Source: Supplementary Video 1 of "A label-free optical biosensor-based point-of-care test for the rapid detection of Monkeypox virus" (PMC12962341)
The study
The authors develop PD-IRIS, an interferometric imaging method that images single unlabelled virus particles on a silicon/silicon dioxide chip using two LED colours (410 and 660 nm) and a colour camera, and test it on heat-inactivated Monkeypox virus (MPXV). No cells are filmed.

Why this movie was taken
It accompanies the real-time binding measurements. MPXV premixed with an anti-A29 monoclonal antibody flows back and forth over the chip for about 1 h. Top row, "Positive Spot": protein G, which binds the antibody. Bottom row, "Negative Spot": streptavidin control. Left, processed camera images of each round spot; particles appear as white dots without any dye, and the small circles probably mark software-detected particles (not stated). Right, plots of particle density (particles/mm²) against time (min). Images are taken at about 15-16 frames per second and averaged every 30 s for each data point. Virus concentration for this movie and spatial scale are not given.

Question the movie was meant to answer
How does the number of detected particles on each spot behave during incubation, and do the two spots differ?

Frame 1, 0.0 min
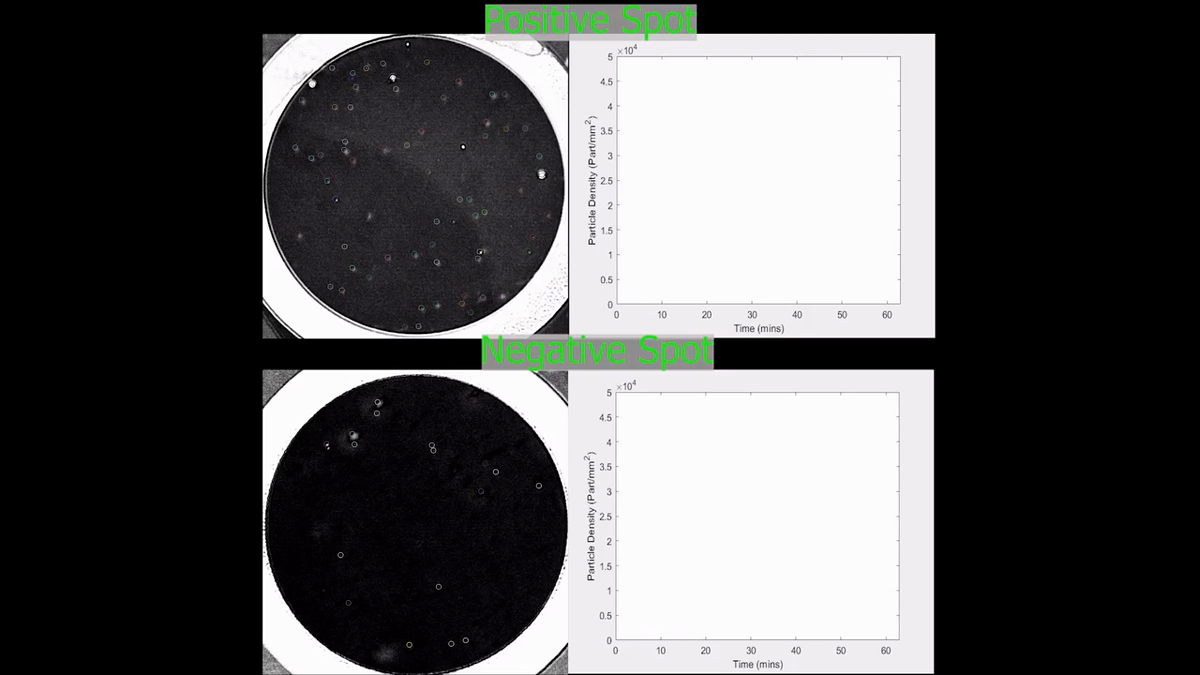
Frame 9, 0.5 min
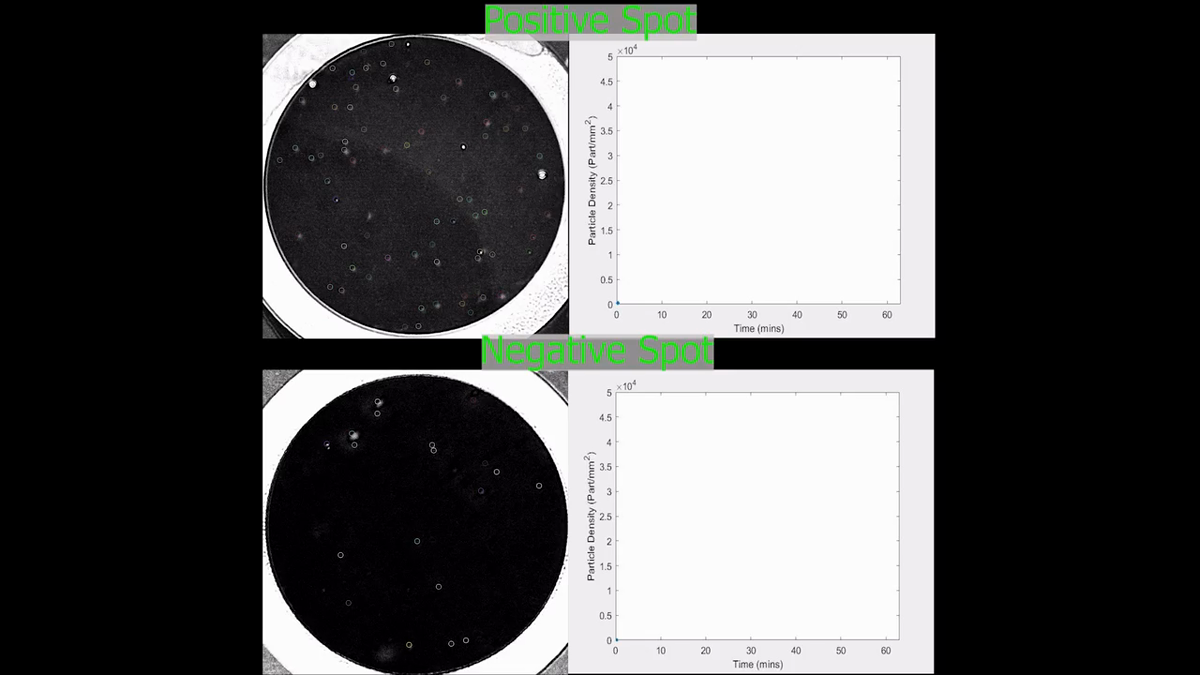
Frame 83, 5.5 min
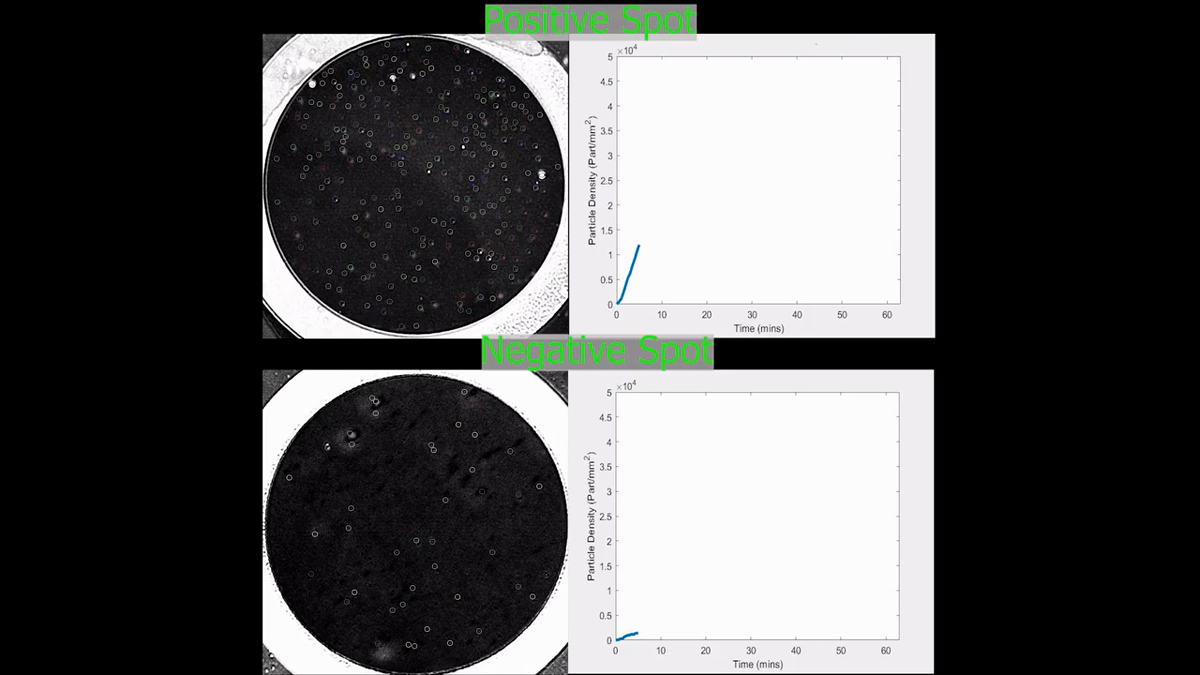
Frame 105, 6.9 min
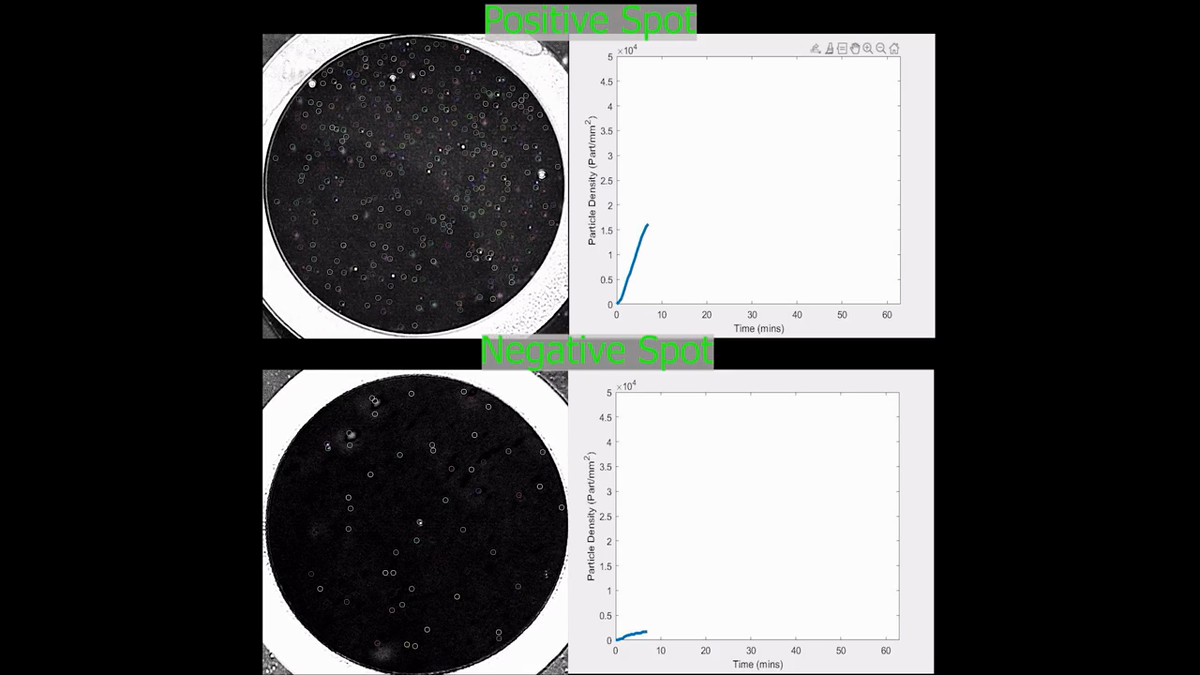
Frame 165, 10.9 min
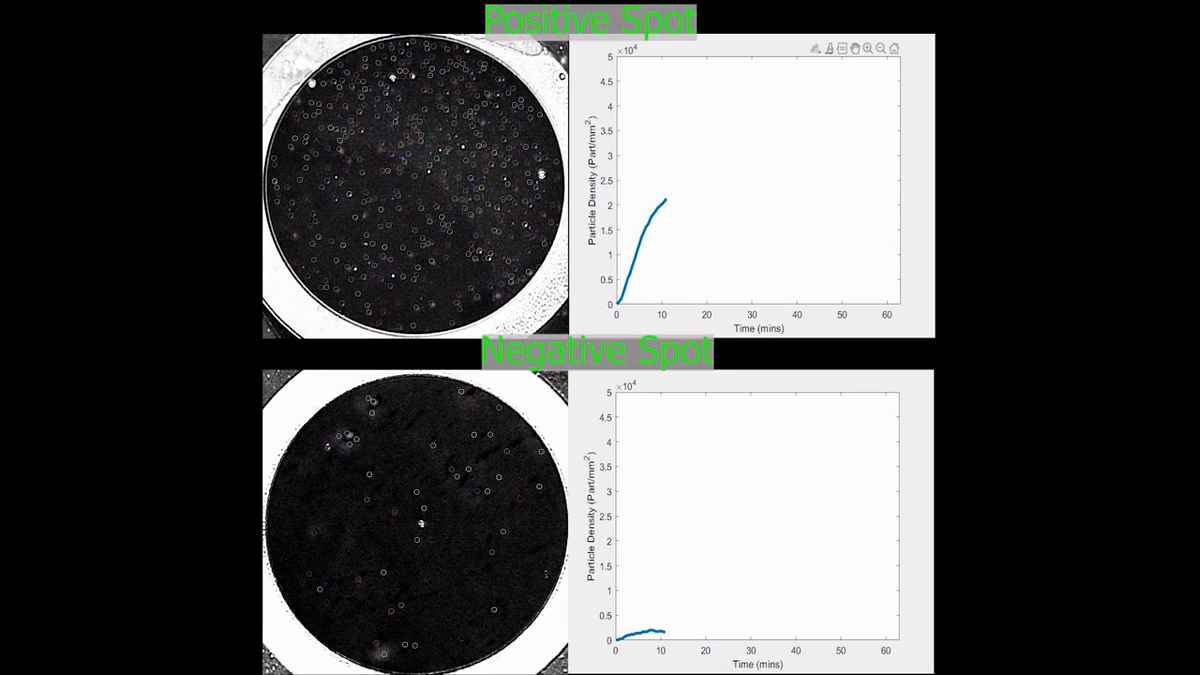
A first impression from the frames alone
Loss of captured particles seems absent in the first minutes and becomes steady later. Frames and notes: almost no circled particles vanish on protein G in the first five minutes, but later about 12-20% vanish every four minutes, while the brightest nearly all stay. A single fixed release rate would already have removed a visible share early. Known: free IgG competes for protein G, and dissolved competitors can speed the release of weakly multivalent cargo by taking over tethers one at a time. Inference: as free anti-A29 fills protein G, later virions may be held by fewer Fc contacts, or existing tethers may be replaced, so release rises with time. A detector that drops faint, crowded particles as density grows would look similar.

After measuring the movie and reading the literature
Early virus retention is probably a tracking delay
On the one sensor spot measured, circled virus particles almost never disappeared in the first six minutes, but this is most likely because the tracking software hides short stays, and afterwards losses depended on how long a particle had been circled and how faint it was, with no sign of loss rising as the experiment went on.

Nothing here tests the cause directly: raw images without the tracker, its settings, and a run with altered free antibody are all unavailable. What follows comes from one protein G spot in one movie.

The early absence is real. After correcting a drift of about 3 pixels, 3 circles that had landed ended before minute 6, none of them before minute 4; 30 more ended in minutes 6-10. Of 68 circles present at the start, 5 were flagged as lost by minutes 4-5, but all 5 still show a displaced circle. The later loss is also real, though smaller than stated: at most about 14% per four minutes, around minutes 9-15, and 7% after minute 46. After minute 10 it falls rather than rises.

The early gap probably reflects tracking. The authors discard features that do not stay in place over multiple 30-second frames. Such a filter hides short stays whenever they occur, and circles landing after minute 20 show the same delay: few losses below three minutes of age, a peak at 4-6 minutes, then a slow decline. Because landings begin around minutes 1-2, few losses can show before minutes 4-6. A model using only circle age, fitted to these late landers, predicts losses among circles landing before minute 20: 32.0 against 30 seen at 6-10 minutes and 114.7 against 114 at 10-20 minutes. A constant rate does worse.

Some measurements go against this. Before minute 6 the model still expects 6.6 losses and 3 were seen, so a smaller true early loss remains possible. The youngest circles have reduced, not zero, loss. I left out 41 very short stays; 16 inspected ones were detector flicker or marker jumps.

The antibody idea has little support. Loss does not rise late, and later landers are not lost consistently sooner: absence at age six minutes goes from 0.17 to 0.24 and back to 0.16. Streptavidin also loses circles, but that count is poorly registered and unverified.

The later losses are probably mixed. After minute 30 the dimmest quarter lost 15% per four minutes, the brightest 0.4%. Many return at the same place, and a weak dot remains on average, yet many sites look empty. Loss falling with age resembles adhesion strengthening of influenza virions (PMC5047597), but flicker or a mixed population would look alike.

The paper plots only net density (Fig. 5c). I file the early gap as a probable tracking artefact, with ordinary age- and brightness-dependent loss behind it.

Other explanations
(a) Free antibody filling protein G makes release rise with time (first reader): about 7%. For: large antibody excess (~8300:1 at 10^5 PFU/mL); authors say excess antibody occupies the spot; the 3-against-6.6 early shortfall. Against: after minute 10 loss per particle-min falls, 0.050 to 0.027; cohorts landing at 1-3, 4-6, 7-12, 13-20, 21-30, 31-40, 41-50 min are absent at age 6 min in 0.17, 0.18, 0.20, 0.24, 0.24, 0.17, 0.16: a small rise to mid-movie, then a fall. Streptavidin also loses circles (unverified).
(b) Dropout of faint particles, as a share of later losses: likely. For: steep brightness dependence, same-site returns, weak dot left after loss (5.47±0.31 against 2.57±0.25 four min before landing, a check, different clock times). Against: many sites look empty.
(c) Crowding-driven dropout: weak. Early, loss is 0.122, 0.162, 0.118 for 0-1, 2-3, 4+ neighbours; at 12-30 min 0.117, 0.146, 0.093; but after 30 min 0.055, 0.079, 0.085, a mild rise in the direction of this rival. Loss falls overall as the spot fills.
(d) True release with strengthening attachment or a mixed population: plausible for part, not separable from (b).
(e) Drift and marker jumps: present, and explain about a third of early flagged losses and all 5 frame-1 flags.

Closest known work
PMC9519543 (opened): nearest for the early gap. Same group; real-time SP-IRIS tracks binding and debinding, repairs gaps and removes single-frame positives. Differs: nanorod-labelled miRNA.
PMC5047597 (opened): nearest for the later loss. Influenza virions on receptor bilayers; a minimum residence cutoff defines a binding event, and off-rate falls with contact time (adhesion strengthening). Differs: mobile receptors, fluorescent virus.
PMC9523699 (opened): competitors weaken multivalent binding; equilibrium, not release over time.
PMC8069658 (not opened, search listing): IRIS kinetics of vesicle binding.
Left as new: only the same age-dependent loss on a protein G chip, with cause unresolved.

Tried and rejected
Ring template matching missed most late circles; a ring-contrast score over-detected. Survival from peak linking gave 10-19% loss, but montages showed many circles still present, so circles were scored directly around each site. Whole-frame registration missed the drift; inner-disc registration found it. A constant loss rate was tested and fits worse than the age model: 11.7 against 3 before 6 min, 98.9 against 114 at 10-20 min. Seven searches (27-29, 31, 32, 35, 39) listed no report of single-virion loss on protein G with free antibody.

